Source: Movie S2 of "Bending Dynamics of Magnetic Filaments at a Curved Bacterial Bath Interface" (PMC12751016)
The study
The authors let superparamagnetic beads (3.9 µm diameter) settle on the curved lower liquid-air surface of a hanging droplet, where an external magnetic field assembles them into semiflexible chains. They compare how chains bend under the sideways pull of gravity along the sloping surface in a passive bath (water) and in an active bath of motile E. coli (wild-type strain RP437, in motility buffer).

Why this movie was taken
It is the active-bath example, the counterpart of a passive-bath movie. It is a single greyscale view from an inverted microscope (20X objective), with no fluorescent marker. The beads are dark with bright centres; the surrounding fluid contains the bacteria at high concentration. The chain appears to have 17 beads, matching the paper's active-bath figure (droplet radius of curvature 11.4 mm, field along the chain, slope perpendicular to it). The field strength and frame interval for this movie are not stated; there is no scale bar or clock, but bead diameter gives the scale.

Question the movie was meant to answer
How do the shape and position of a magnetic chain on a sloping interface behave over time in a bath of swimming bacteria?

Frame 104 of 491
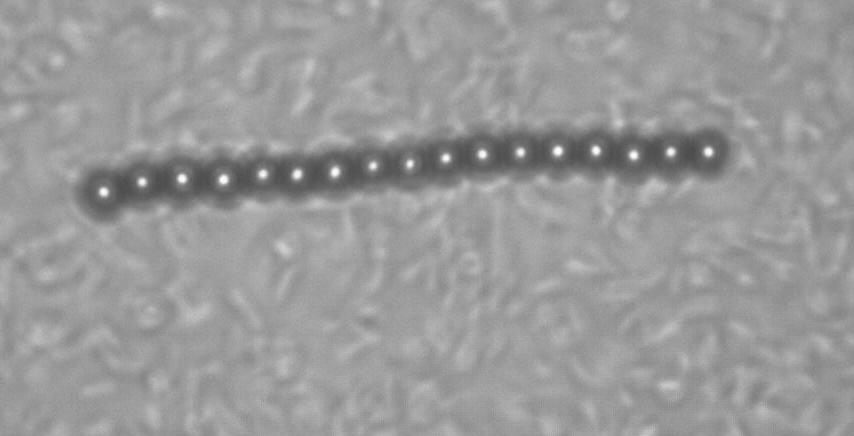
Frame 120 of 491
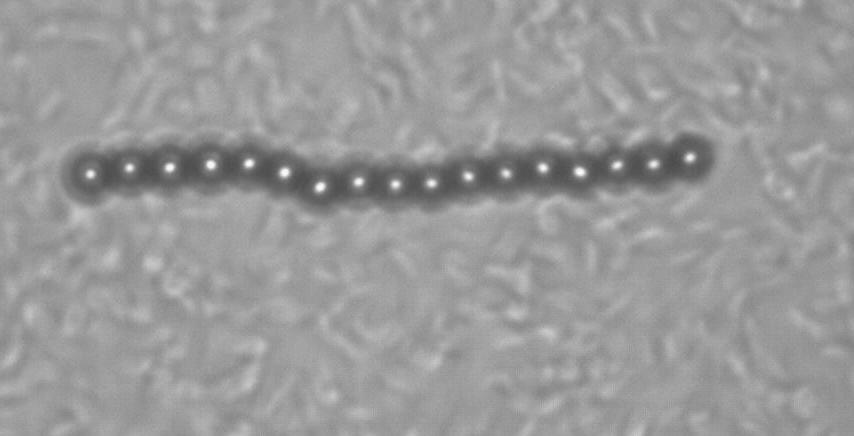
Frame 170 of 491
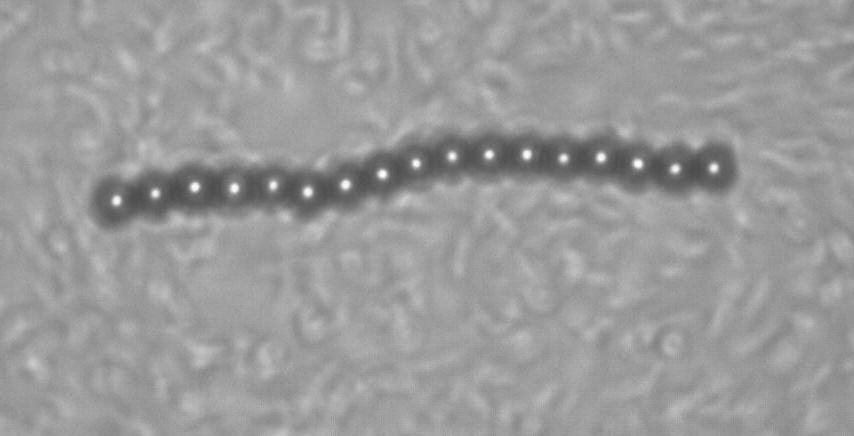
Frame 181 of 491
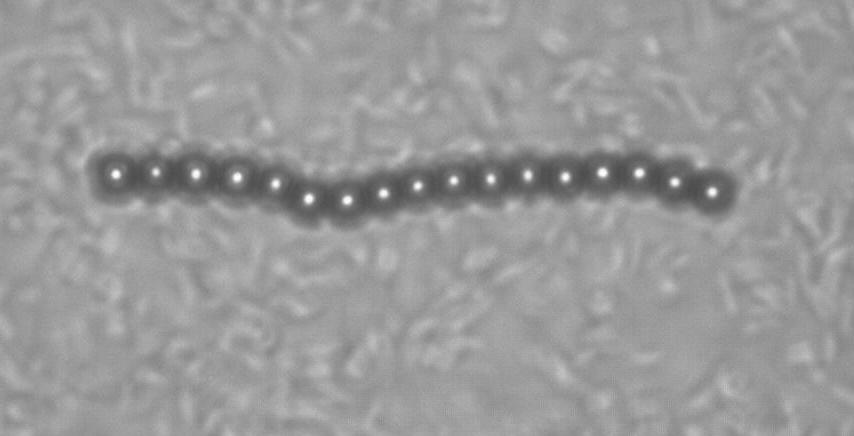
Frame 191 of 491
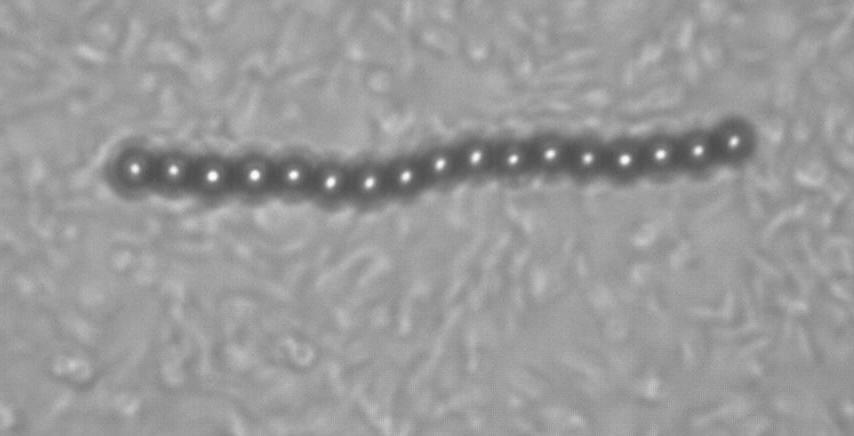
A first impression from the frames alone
Beads 5 and 6 look closer together than touching spheres should, and the distance changes, so this contact may tilt out of the interface plane. Frames, by eye: the in-plane centre distance 5-6 is close to its neighbours' in frames 15, 42 and 57, but about 8-10% shorter in frames 99, 104, 225, 239, 253 and 267, then intermediate later. Knowledge: touching rigid spheres keep a fixed centre distance, so a smaller bead would give a constant short spacing, not a varying one. Inference: one bead probably rides up or down relative to its neighbour. A tilt of roughly 20-25 degrees would give this shortening. The notes treat the chain as two-dimensional and explain the hinge near beads 5-7 by a weak contact. A third-dimension kink, perhaps from a cell under one bead or uneven seating at the liquid-air surface, would offer another explanation for the recurring notch there. A gap that opens and closes is the main alternative.

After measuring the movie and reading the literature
Bead contacts shorten, probably tilting out of plane
In one chain of magnetic beads jostled by swimming bacteria, neighbouring beads repeatedly look closer together than they normally sit, at many contacts and not only the one first noticed, most likely because one bead moves up or down out of the plane of view.

The first reader thought beads 5 and 6 in the active-bath chain sit closer than touching spheres should, and that this changes. Tracking all 17 beads in 491 frames confirms it: 5-6 starts at 38-39 px, is short in 6 of 6 named frames, and partly recovers. An estimate ignoring the bright centre agrees (r 0.99).

The contact is not special in kind. I count 48 shortening episodes at 12 of 16 contacts, 10 of them at 5-6. It shortens most often; 11-12 goes furthest, 24.5%.

Two things limit the explanation. Bead height cannot be measured here, and no passive movie at the same field exists. At 5-6 itself, its 10 episodes show no extra focus difference between the two beads (p 0.47).

Tilt out of the plane still fits best overall. Active distances have a ceiling and stray downward (15 of 16 contacts); passive ones have a floor and stray upward (14 of 15). All 16 active contacts at some time fall 5% below their median; 0 of 15 passive ones do. Pooled over 48 episodes, the two beads of a shortened contact differ in focus more than at shifted times (p 0.001), with or without 5-6 and the deepest event; 21 passive gap openings show no significant change. This support comes from 4 of the 7 most affected contacts, and only 11 of 48 episodes pass singly. At 5-6, bead 6's spot width does follow distance over the movie (r -0.51, p 0.002), so evidence there is mixed. Closing gaps offer only about 4% (Fig. S2b), less than the larger drops. I put tilt at 0.75 for the chain and 0.6 for 5-6.

The kink at beads 4-8 does not follow 5-6 distance (0 of 5 beads), so the tilt is not shown to make the notch. Bacterial cause, and a cell beneath a bead, are untested.

The paper treats the chain as two-dimensional and plots spacing only in the passive bath, as expansion. It says beads hover unattached, which allows vertical motion. The nearest other paper I opened, PMC11509676, follows single beads in two dimensions. Searches found no report of this tilt. The result is a modest caution about top-view bending, from one chain; a focus series or holographic recording at fixed field, with and without motile cells, would settle it.

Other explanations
Gap opening and closing (about 0.12 chain-wide, 0.2 at 5-6). For: Fig. S2b puts spacing about 4% above contact near this field in water, and 5-6 lacks an episode-level focus change. Against: drops reach 13% at 5-6 and 24.5% at 11-12; passive gaps give the opposite skew; gap events carry no significant focus change. It may supply part of the variation.
Optical shift of a bead's image by a cell in the light path (about 0.08; 0.15 at 5-6). For: 4-5 lengthens as 5-6 shortens (-0.48), and contour slope at 5-6 is 0.68, below 1; slopes are only 0.15-0.41 at 4-5, 9-10, 14-15, 15-16, so small changes there may be shifts of single images. A cell over a bead could also alter its focus signature. Against: slopes near 1 at 6-7, 7-8, 8-9, 11-12; core-masked centres agree.
Unequal bead size (about 0.05 as cause of the changes): explains constant offsets such as 41.3 px at 3-4, not changes in time; could predispose a contact to tilt.
Noise, drift or spliced frames: rejected.

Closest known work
PMC12751016 (source, opened) is nearest: same chain; it reports spacing growth in the passive bath. Left as new: shortening of projected contacts in the active bath, and the evidence for tilt.
PMC11509676 (opened, passages on height and vertical): superparamagnetic beads with swimming bacteria at an air-water interface; single tracers, quasi-two-dimensional, no linked beads in what I read.
PMC11297967 (opened, passages): paramagnetic beads with E. coli in two dimensions; repulsive crystal, no touching links.
PMC5730581 (abstract only): one superparamagnetic bead in an E. coli bath.
PMC6631676 (abstract only): simulated semiflexible chain among active crowders shrinks then swells; overall size, not bead-bead tilt.
Seven searches of open titles and abstracts found no report of magnetic-chain contacts tilting out of plane in a bacterial bath.

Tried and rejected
A first detector returned 33-51 points per frame and was replaced. Peak brightness is saturated in 22% (active) and 67% (passive) of spots and was not used. A far-halo centre was noisy (r 0.18-0.83). Scale bars could not fix the movie scale, so no absolute contact length is claimed. The per-contact focus correlations were about 128 tests in the main movie; they were replaced by the pooled episode test. The 90th-percentile yardstick flags 3 of 15 passive contacts (11-12, 12-13, 15-16), because long gap openings raise the percentile there; against the median, 0 of 15 are short. A true gap opening in the main movie (16-17 near frame 213, +28.5%) shows that the tracker sees gaps.

